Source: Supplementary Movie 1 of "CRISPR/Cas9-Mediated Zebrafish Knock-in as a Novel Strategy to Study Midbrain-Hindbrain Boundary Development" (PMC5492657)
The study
The authors use CRISPR/Cas9 to insert fluorescent reporters upstream of the start codon of otx2 or pax2a in zebrafish, and test these lines as tools for studying the midbrain-hindbrain boundary (MHB) in embryos and the adult brain.

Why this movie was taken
To try the otx2:tRFP line in live imaging. One living, anaesthetised embryo, mounted in agarose, is filmed from the dorsal side from about 17 hpf. Red is tRFP under control of the endogenous otx2 locus, used here to follow midbrain cells; cells of the retina are also in the field. Grey is transmitted light. Single merged panel; each frame is a maximum intensity projection of about 30-40 µm of tissue (2 µm z-steps). The printed clock runs from 0 to about 5 h 28 min, about 8 min per frame over 42 frames (a figure legend says 6 min). Scale bar 50 µm. Anterior is probably up, but this is not stated for the movie.

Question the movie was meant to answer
How do the labelled cells and the shape of the neural tube around the MHB change over this period, if at all?

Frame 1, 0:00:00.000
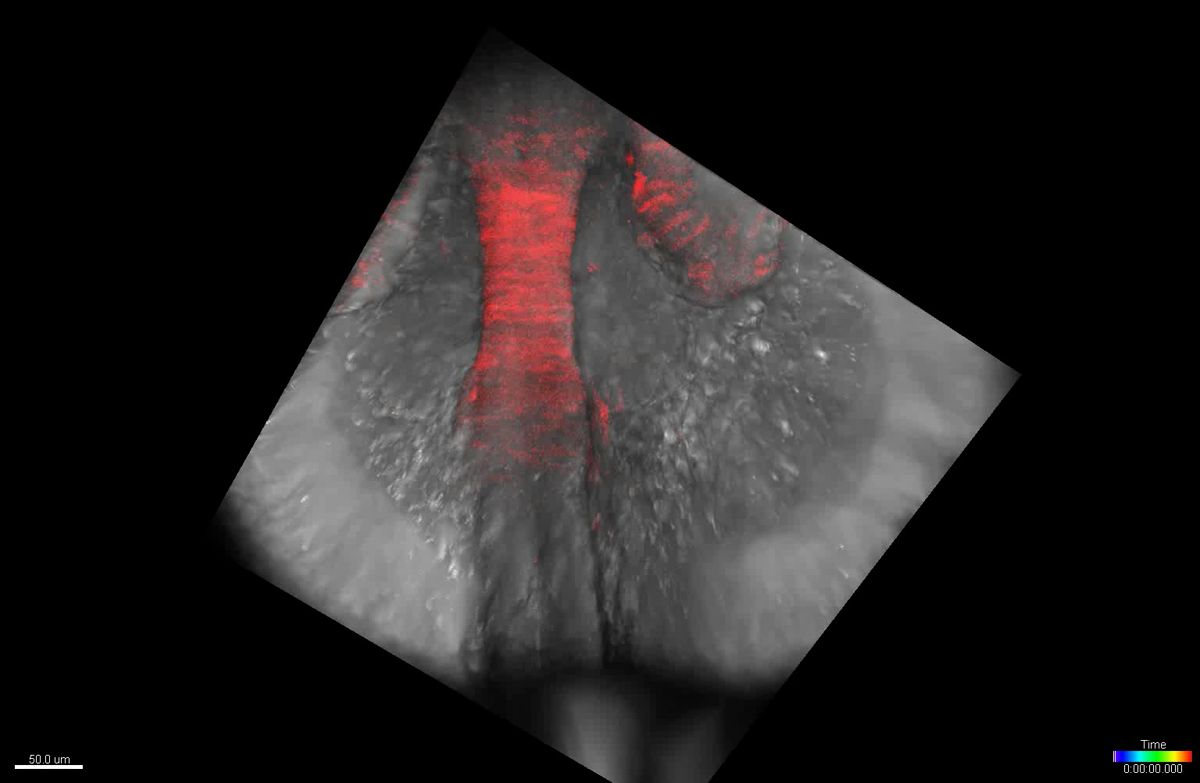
The embryo is shaping its brain from a neuroepithelium whose elongated cells reach from the midline, where the ventricle will open, to the basal surface at the tube's outer edge. From other work, Otx2 specifies forebrain and midbrain, and mutual repression with Gbx factors in the anterior hindbrain positions the MHB. There, Wnt1, Fgf8 and Pax2a maintain an organizer that patterns both neighbours, while cell shortening and basal constriction fold the tissue. The movie tests whether tRFP from the otx2 locus can follow midbrain cells through this shaping.

At about 17 hpf the neural tube is still a compact rod with no clear open ventricle. Fine transverse streaks of tRFP fit neuroepithelial cells lying across its width. The reporter is strong in the narrow stretch between the eyes, probably midbrain plus caudal forebrain, and fades where the tube flares, leaving the tissue behind, presumably hindbrain, almost unlabelled. This gradual edge need not match current otx2 transcription, because stable tRFP can persist after expression falls and projection merges depths. The flare may mark the future MHB region, but no sharp fold is evident. Separate, radially arranged retinal cells also carry tRFP, and a few labelled cells beside the tube could be migrating crest or mesenchyme.

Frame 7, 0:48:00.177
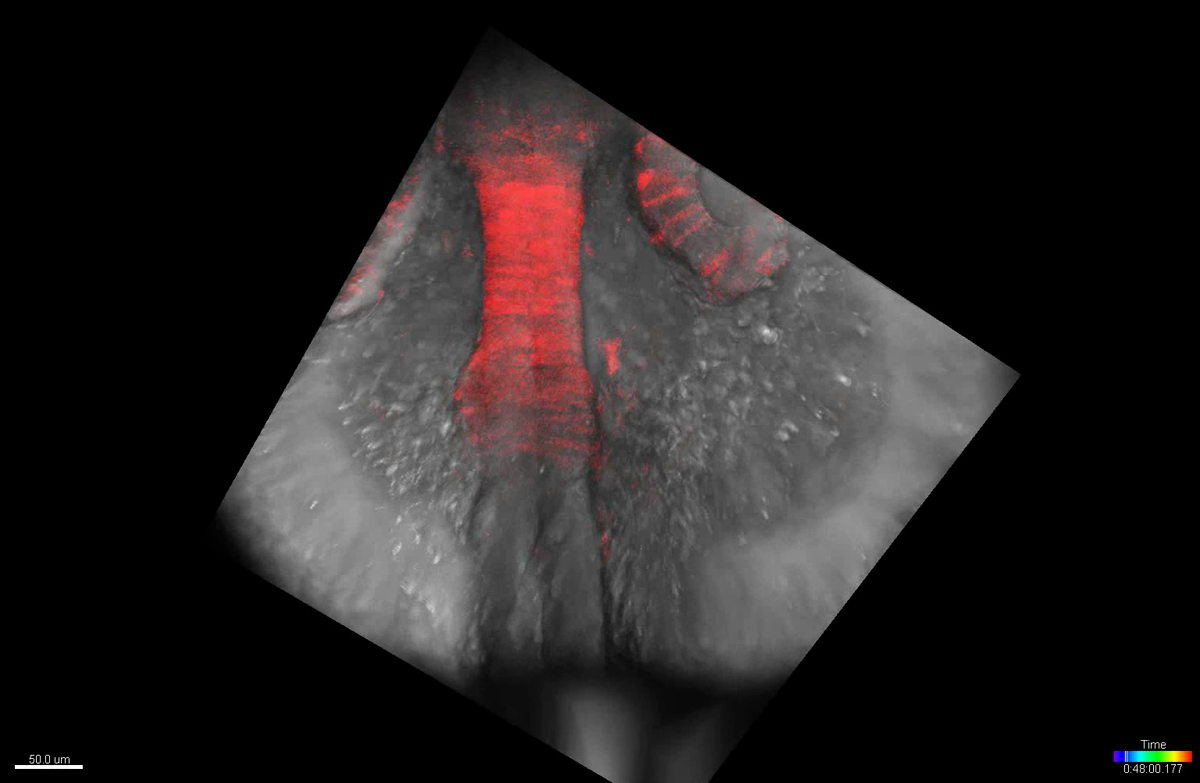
The neural tube is beginning to take on regional shape while tRFP builds up within it. Just behind the narrow stretch, its walls bow out into a more distinct bulge, and a midline seam appears there, probably where the apical surfaces of the two sides meet before the ventricle opens. No open lumen or sharp MHB fold is visible yet. Transverse streaks merge into more continuous label, and the caudal limit looks better defined without advancing into the presumed hindbrain. Continued translation and maturation of tRFP could explain this without new otx2 activation.

Beside the bulge, one labelled cell stretches along the tube, advances toward the eye level by roughly 40 µm, then shortens. This extension and retraction favours active migration, probably of midbrain-derived crest carrying tRFP.

The retina now curves around a clear pocket, consistent with optic cup invagination around the lens, although a small change in depth could contribute.

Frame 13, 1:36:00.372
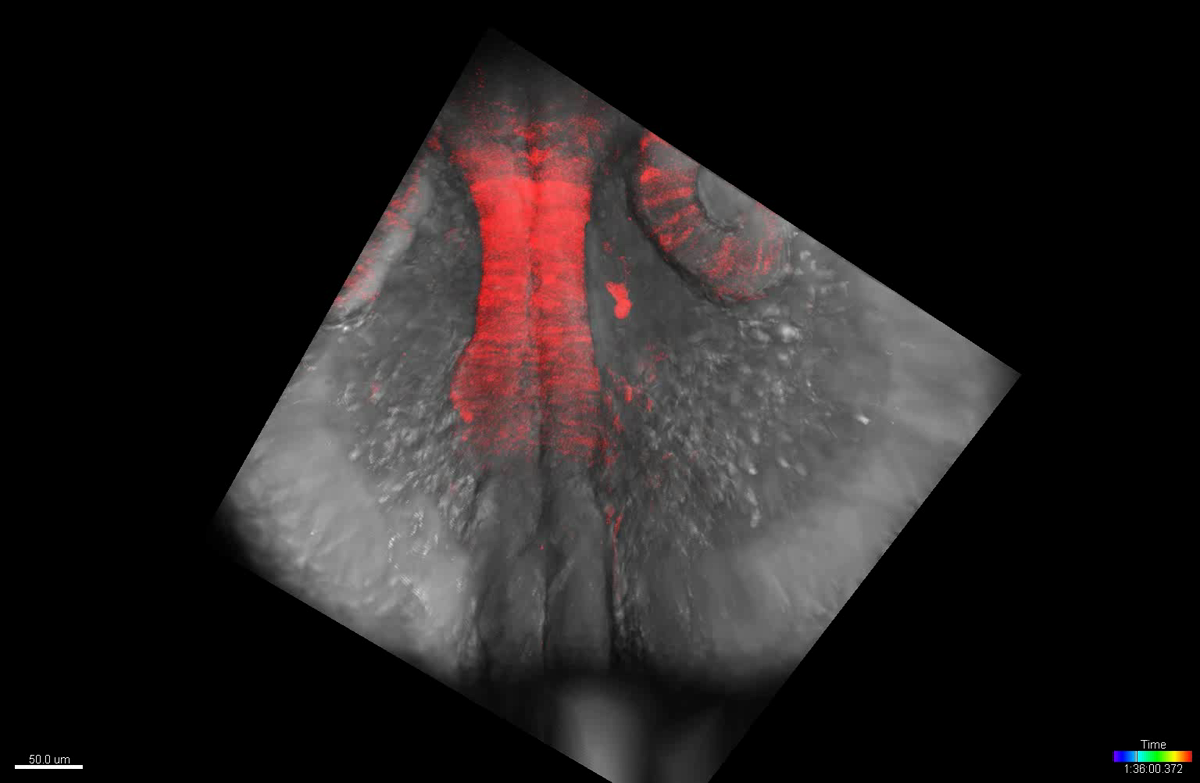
The neural rod is resolving into mirror-image left and right walls. The midline seam, earlier clearest in the bulge, now runs unbroken from eye level through the narrow tRFP-positive stretch into the unlabelled hindbrain, and transverse streaks that spanned the rod are interrupted along it. In zebrafish neural rods generally, Pard3 and junction proteins gather at the midline, where cells divide and build opposing apical surfaces (PMC7774892, PMC2791883). That process probably underlies this seam, though no polarity marker is imaged. The front stretch widens only slightly, so here the walls separate before ventricle inflation.

The hindbrain is ahead: well behind the tRFP limit its seam has opened into a small dark diamond about 25 µm across, probably the hindbrain lumen or a rhombomere-boundary furrow beginning to part.

The caudal tRFP limit stays near the back of the bulge, arguing against large-scale mixing of labelled cells into the hindbrain. The MHB still lacks a sharp fold.

The labelled cell beside the tube moves another 40 µm or so forward, strengthening the case for migration. It briefly appears as two bodies, either a division or a neighbour joining it. Smaller labelled cells gather beside the bulge, probably more crest.

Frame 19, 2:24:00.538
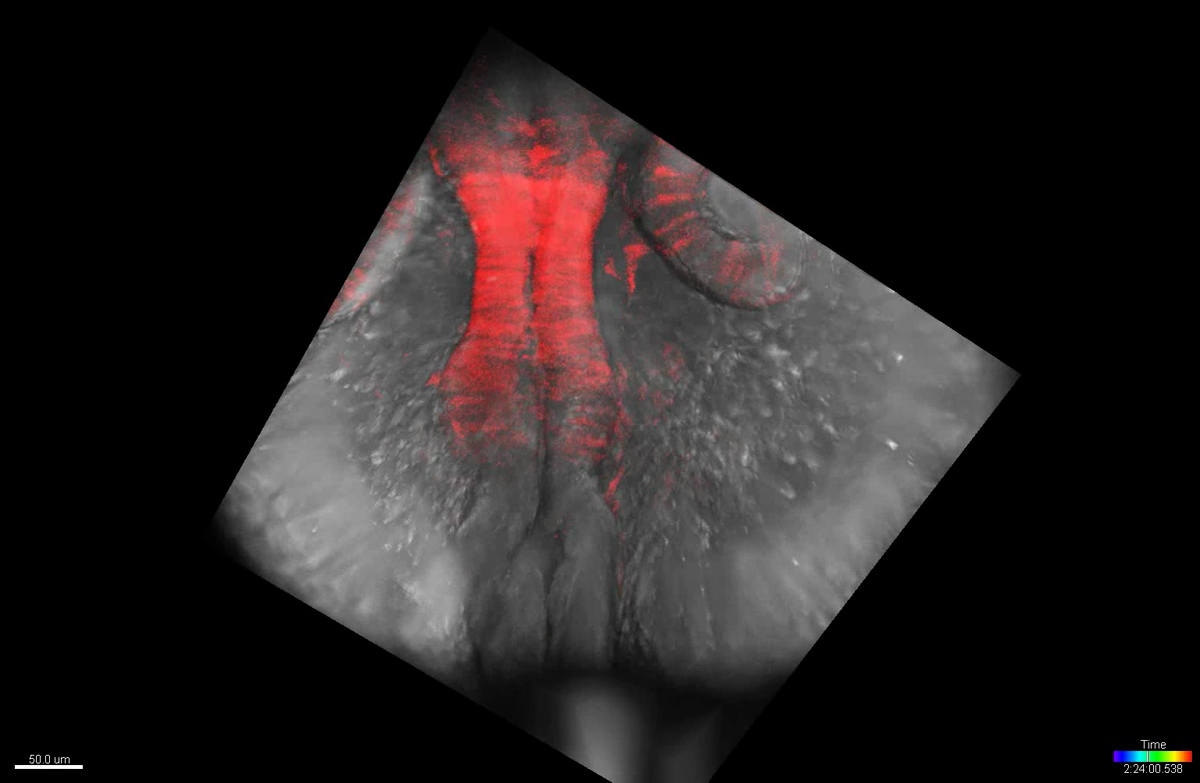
The midbrain walls are starting to part along the midline. The seam in the narrow tRFP-positive stretch has darkened into a thin slit roughly 75 µm long, which fits early lumen opening between apical surfaces. In zebrafish generally, epithelial polarity first lets the ventricle open, and ion-pump-driven fluid inflates it later. The slit is still too narrow to suggest much inflation.

The tube is also shaping unevenly: the bulge and the eye-level end each widen by about 20 µm, while the waist between them changes less. The bulge becomes two rounded lobes, and a shallow indentation begins to set one lobe off from the hindbrain near the caudal tRFP limit. This may be the first sign of the MHB fold, where cell shortening is a likely contributor, although cell shape is not resolved. The limit itself holds its place.

The migrating cell moves on beside the optic cup and branches. A small separate piece could be a process, a daughter or a neighbour.

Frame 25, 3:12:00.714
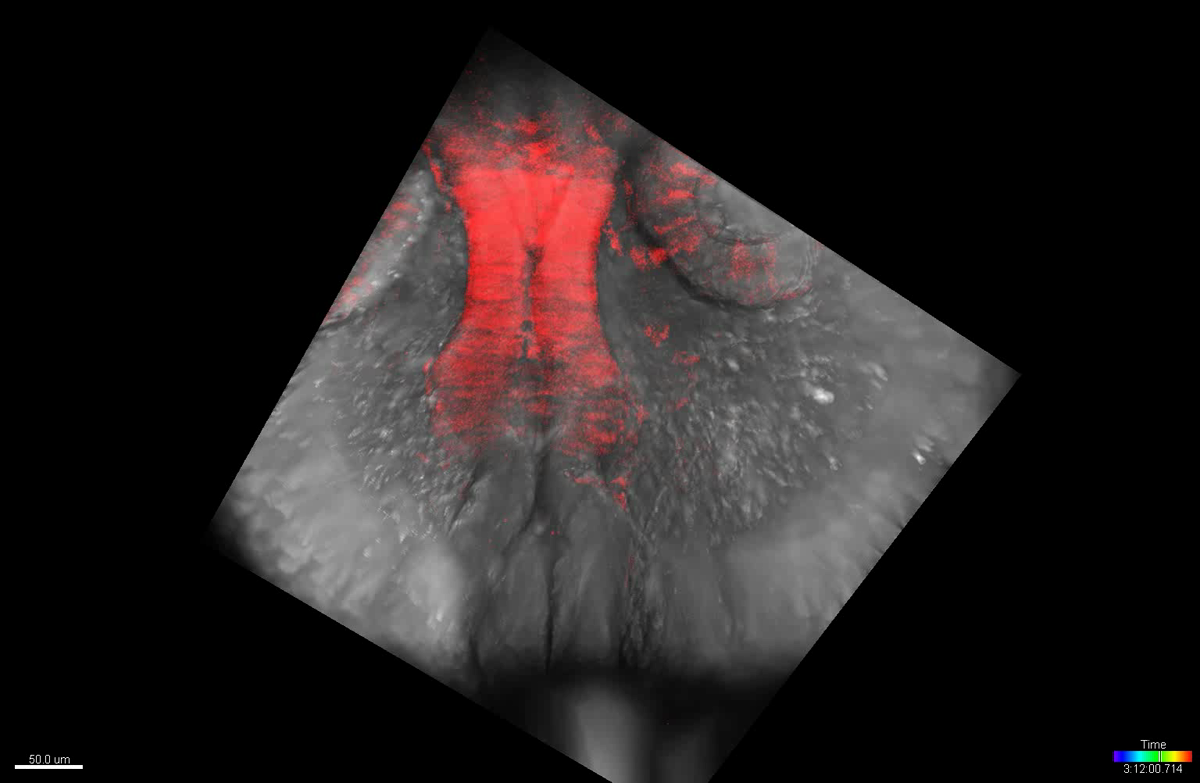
The midbrain keeps growing sideways faster than the tissue in front of it, and that makes the future MHB stand out. The two lobes of the bulge together widen by roughly 15 µm, while the waist gains about 8 µm and the eye-level end very little. The indentation behind the lobes is now a notch on both sides, strengthening the early-fold reading. At the sides the caudal tRFP limit stays just ahead of the notch; nearer the midline it has drifted forward, at least in one lobe, so the border is bending with the tissue rather than staying straight.

The ventricle has not visibly inflated: the slit is no longer or clearly wider, so fluid pressure is unlikely to explain the lobes' growth; cell rearrangement, shape change or proliferation are likelier. Two seams now diverge forward from the slit, perhaps where the walls begin to separate around a median roof.

Beside the tube, the branched label separates into two bodies: one stays near the tube, the other turns outward and reaches the optic cup margin. A second labelled cell appears near the bulge, elongates, then rounds up. Others beside the hindbrain send elongated pieces into the notch. These shape changes suit motile crest or mesenchyme.

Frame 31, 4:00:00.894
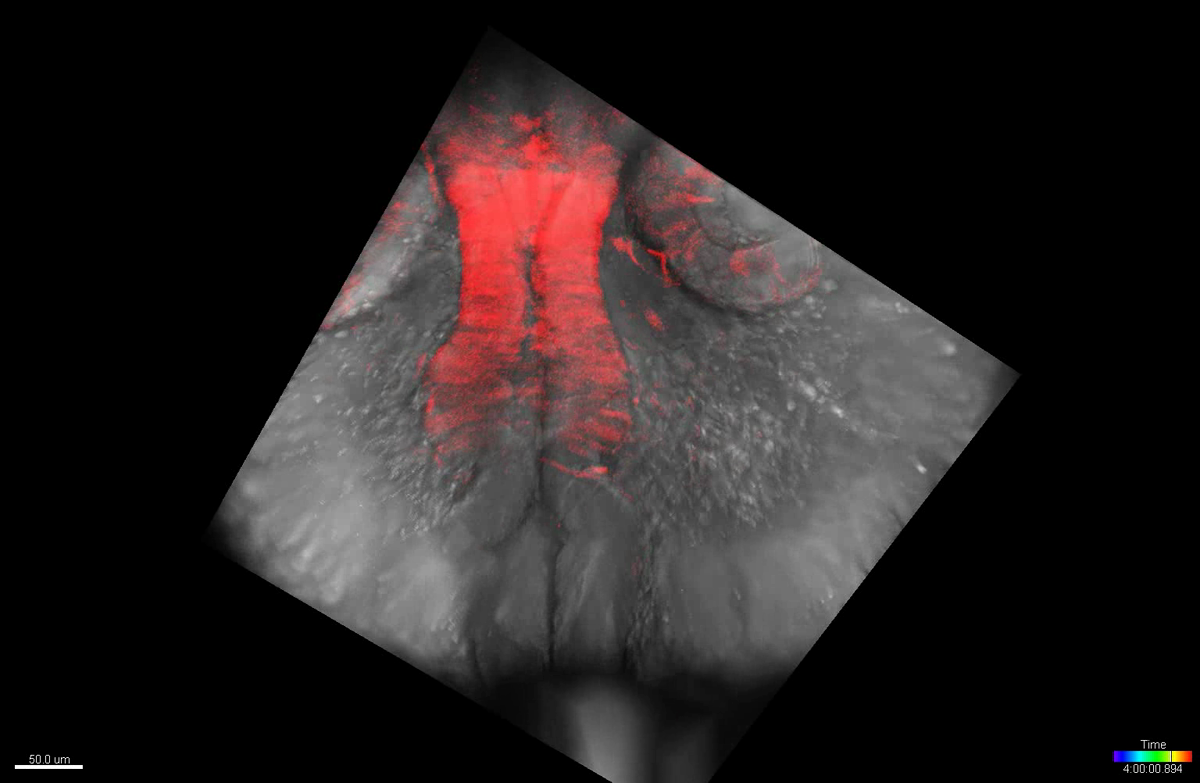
The midbrain lobes have slowed their widening and are mainly being reorganised. Their rear tRFP streaks now slant and fan out, most clearly in one lobe, where their tilt grows from about 5 to 18 degrees, suggesting that neuroepithelial cells are reorienting as the wall bends at the future MHB. The combined lobe width gains only about 3 µm while the waist gains 6-9 µm, so the bulge is no longer outgrowing its neighbours. The midline seam remains a thin line through the lobes and the midbrain ventricle stays narrow.

Behind one lobe, labelled cells that had been beside the hindbrain edge draw into a thin line along the notch, its leading end moving about 25 µm inward, almost to the midline. Their arrival from outside the tube makes crest or mesenchyme entering the cleft likelier than edge neuroepithelium. Most lobe label still stops ahead of it, so this is not evidence of broad midbrain invasion into the hindbrain.

At the optic cup, a labelled cell compacts, elongates, then extends fine branches, suggesting active protrusion. The cell farther back barely advances.

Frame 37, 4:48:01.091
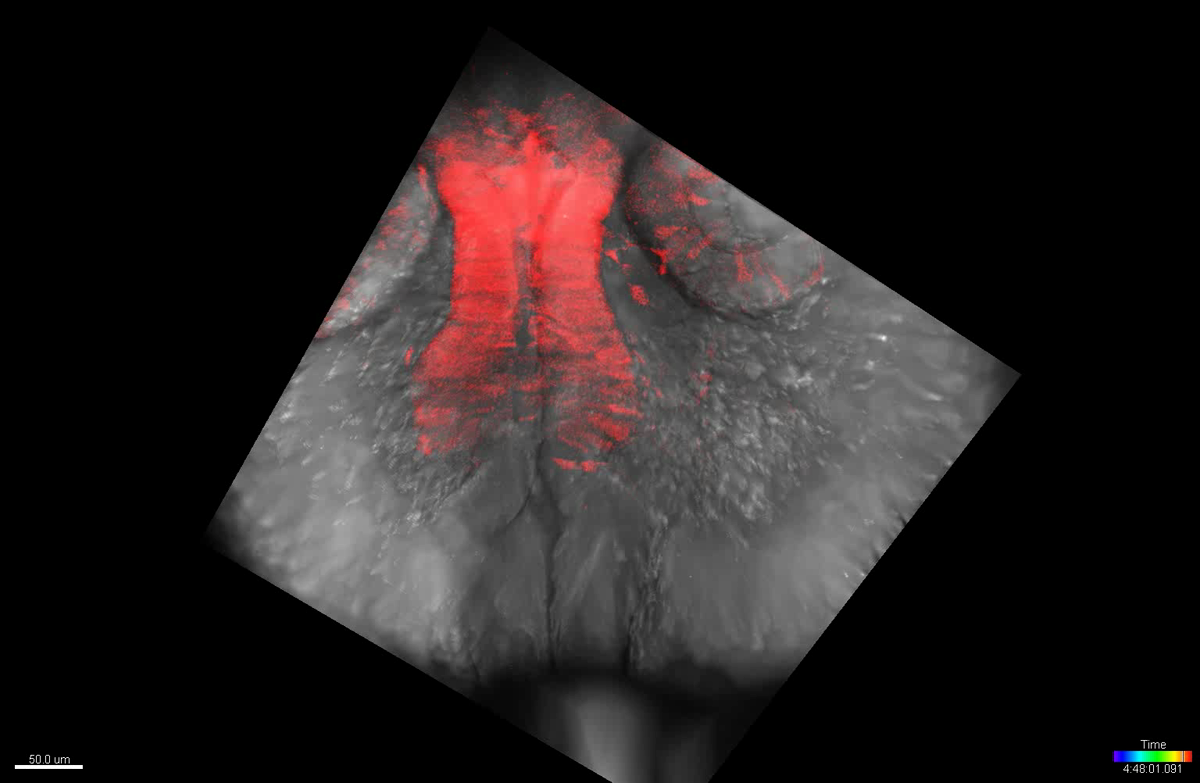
The midbrain lobes have resumed their faster outward growth after a slow spell. Their combined width increases by roughly 13 µm, against about 8 µm at the waist and a similar gain at eye level. The notch behind them deepens, and the rear streaks fan further. At the sides the caudal tRFP limit stays just ahead of the notch; near the midline of one lobe it keeps slipping forward, again with no sign of labelled tissue spreading into the hindbrain.

Where the waist meets the lobes, a tRFP-poor gap widens from about 7 to 12 µm. It lies beside the dark midline seam seen in transmitted light, and that seam becomes thinner rather than wider. The gap may be a lumen tilted under a roof, or inner wall tissue with little tRFP, so it does not by itself show fluid entry.

The labelled strand in the notch pulls back slightly from the midline and becomes a compact, broken bar, which suits a motile cell retracting a process. Beside the waist, the previously slow cell advances about 20 µm and becomes compact and irregular. At eye level, the cell next to the tube thins into fragments, by changing shape or leaving the imaged depth, while the one on the cup margin stays bright and branched.

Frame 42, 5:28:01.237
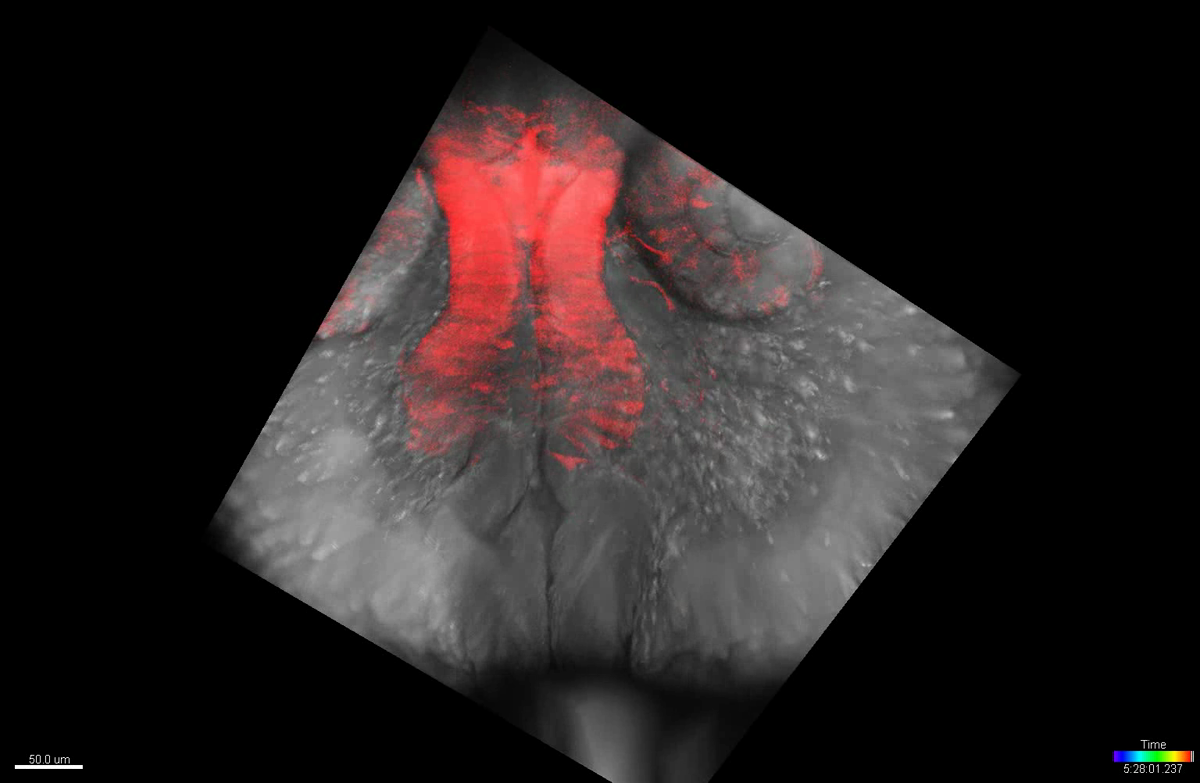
The midbrain walls keep bowing outward without visible inflation between them. The lobes together gain about 10 µm against roughly 5 µm at the waist and slightly more at eye level. The tRFP-poor gap where the waist meets the lobes grows into a wedge about 16 µm wide, but the transmitted-light seam beside it remains a thin line. A roofed lumen and weakly labelled inner wall are both still possible. The hindbrain's dark midline diamond persists behind the notch, so the two walls meet most closely in the boundary region between.

The labelled bar in the notch draws in its outer end and thickens into a wedge about 30 µm long, pointing to the midline. An unlabelled strip still separates it from the fan of slanted streaks in the lobe, so it remains most likely a motile cell lodged in the cleft.

Two labelled cells near the optic cup change most: one elongates, breaks briefly into two pieces, then forms a curved strand about 40 µm long, while another draws out a similar line along the cup margin. They are probably crest cells spreading around the eye.

Over the whole movie, the midbrain reshapes while its caudal tRFP border bends with the deepening fold: it stays nearly level at the sides and ends about 20-40 µm farther forward near the midline, with no broad mixing into the hindbrain.

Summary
The midbrain neuroepithelium changes from a compact rod into paired walls and rounded lobes, folding beside an otx2 reporter border that bends with the fold. At 0:00, tRFP-positive streaks cross the rod and fade at the presumed hindbrain. By 1:36, a midline seam divides left from right, fitting the assembly of opposing apical surfaces known from other zebrafish work (PMC7774892), and the hindbrain seam has opened into a small diamond. A thin midbrain slit follows by 2:24. By 5:28 a tRFP-poor wedge lies beside the midbrain seam, without clear ventricle inflation.

The lobes bow outward from 0:48, fastest around 2:24, slow between 3:12 and 4:00, then resume, roughly doubling the bulge's width (about 90 to 175 µm); the waist also broadens, from about 65 to 115 µm. A notch begins behind them at 2:24, shows on both sides by 3:12 and deepens by 5:28, probably the early MHB fold. From other work, Otx2–Gbx repression positions this boundary (PMC5541008), and cell shortening with basal constriction bends it (PMC6262868); neither is imaged here. The retina curves around the presumed lens while labelled cells, probably crest, move toward the eye.

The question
The movie answers this partly. Tissue shape changes clearly: the rod at 0:00 becomes two walls at 1:36, notched lobes at 3:12, and broader lobes by 5:28. The tRFP-positive tissue brightens until about 1:36, after which the front stretch levels off and the lobes dim slightly as they enlarge. Rear streaks fan out near the notch from 4:00. At the sides the caudal limit stays just ahead of the notch; near the midline it ends roughly 20–40 µm farther forward. No broad spread into the hindbrain is seen.

Neuroepithelial cells cannot be followed individually, so limited mixing, division and shortening remain unresolved. Stable tRFP may outlast otx2 transcription, and the forward shift could be tissue movement or fading label. No MHB marker confirms that the notch is the boundary.

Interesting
Labelled cells beside the tube advance, branch and become thin strands near the eye (1:36, 4:00, 5:28). In other zebrafish work, a crest cluster beside the diencephalon and midbrain at 18 hpf disperses around 22 hpf as single cells with filopodia that move over the eye (PMC7323998), a close match. Other labelled cells enter the notch from beside the hindbrain (3:12–4:00). Movement is well supported; crest identity is only probable. A sox10 or foxd3 reporter and photoconversion could test it.

The lobes widen by about 40 µm from 2:24 to 5:28 while the transmitted-light seam between them does not broaden. Wall growth or cell rearrangement may therefore shape the midbrain before fluid pressure does. In other work, MHB cells still constrict basally in sodium-pump (snakehead) mutants (PMC6262868). I am moderately confident, since a lumen could lie outside the imaged depth or under the tRFP-poor wedge. Membrane-labelled 3D imaging, with cell division or ion pumping blocked separately, would help.

tRFP remains stronger near eye level than in the lobes, even at 5:28. Mean label in the lobes falls by about a quarter after 1:36 while their summed label still rises slightly, which fits dilution as they grow; graded otx2 transcription or different onset times could add to it. The cause is uncertain because projection, tissue depth and near-saturated display at eye level also affect brightness. Quantitative otx2 in situ hybridisation or a short-lived reporter could separate these possibilities.

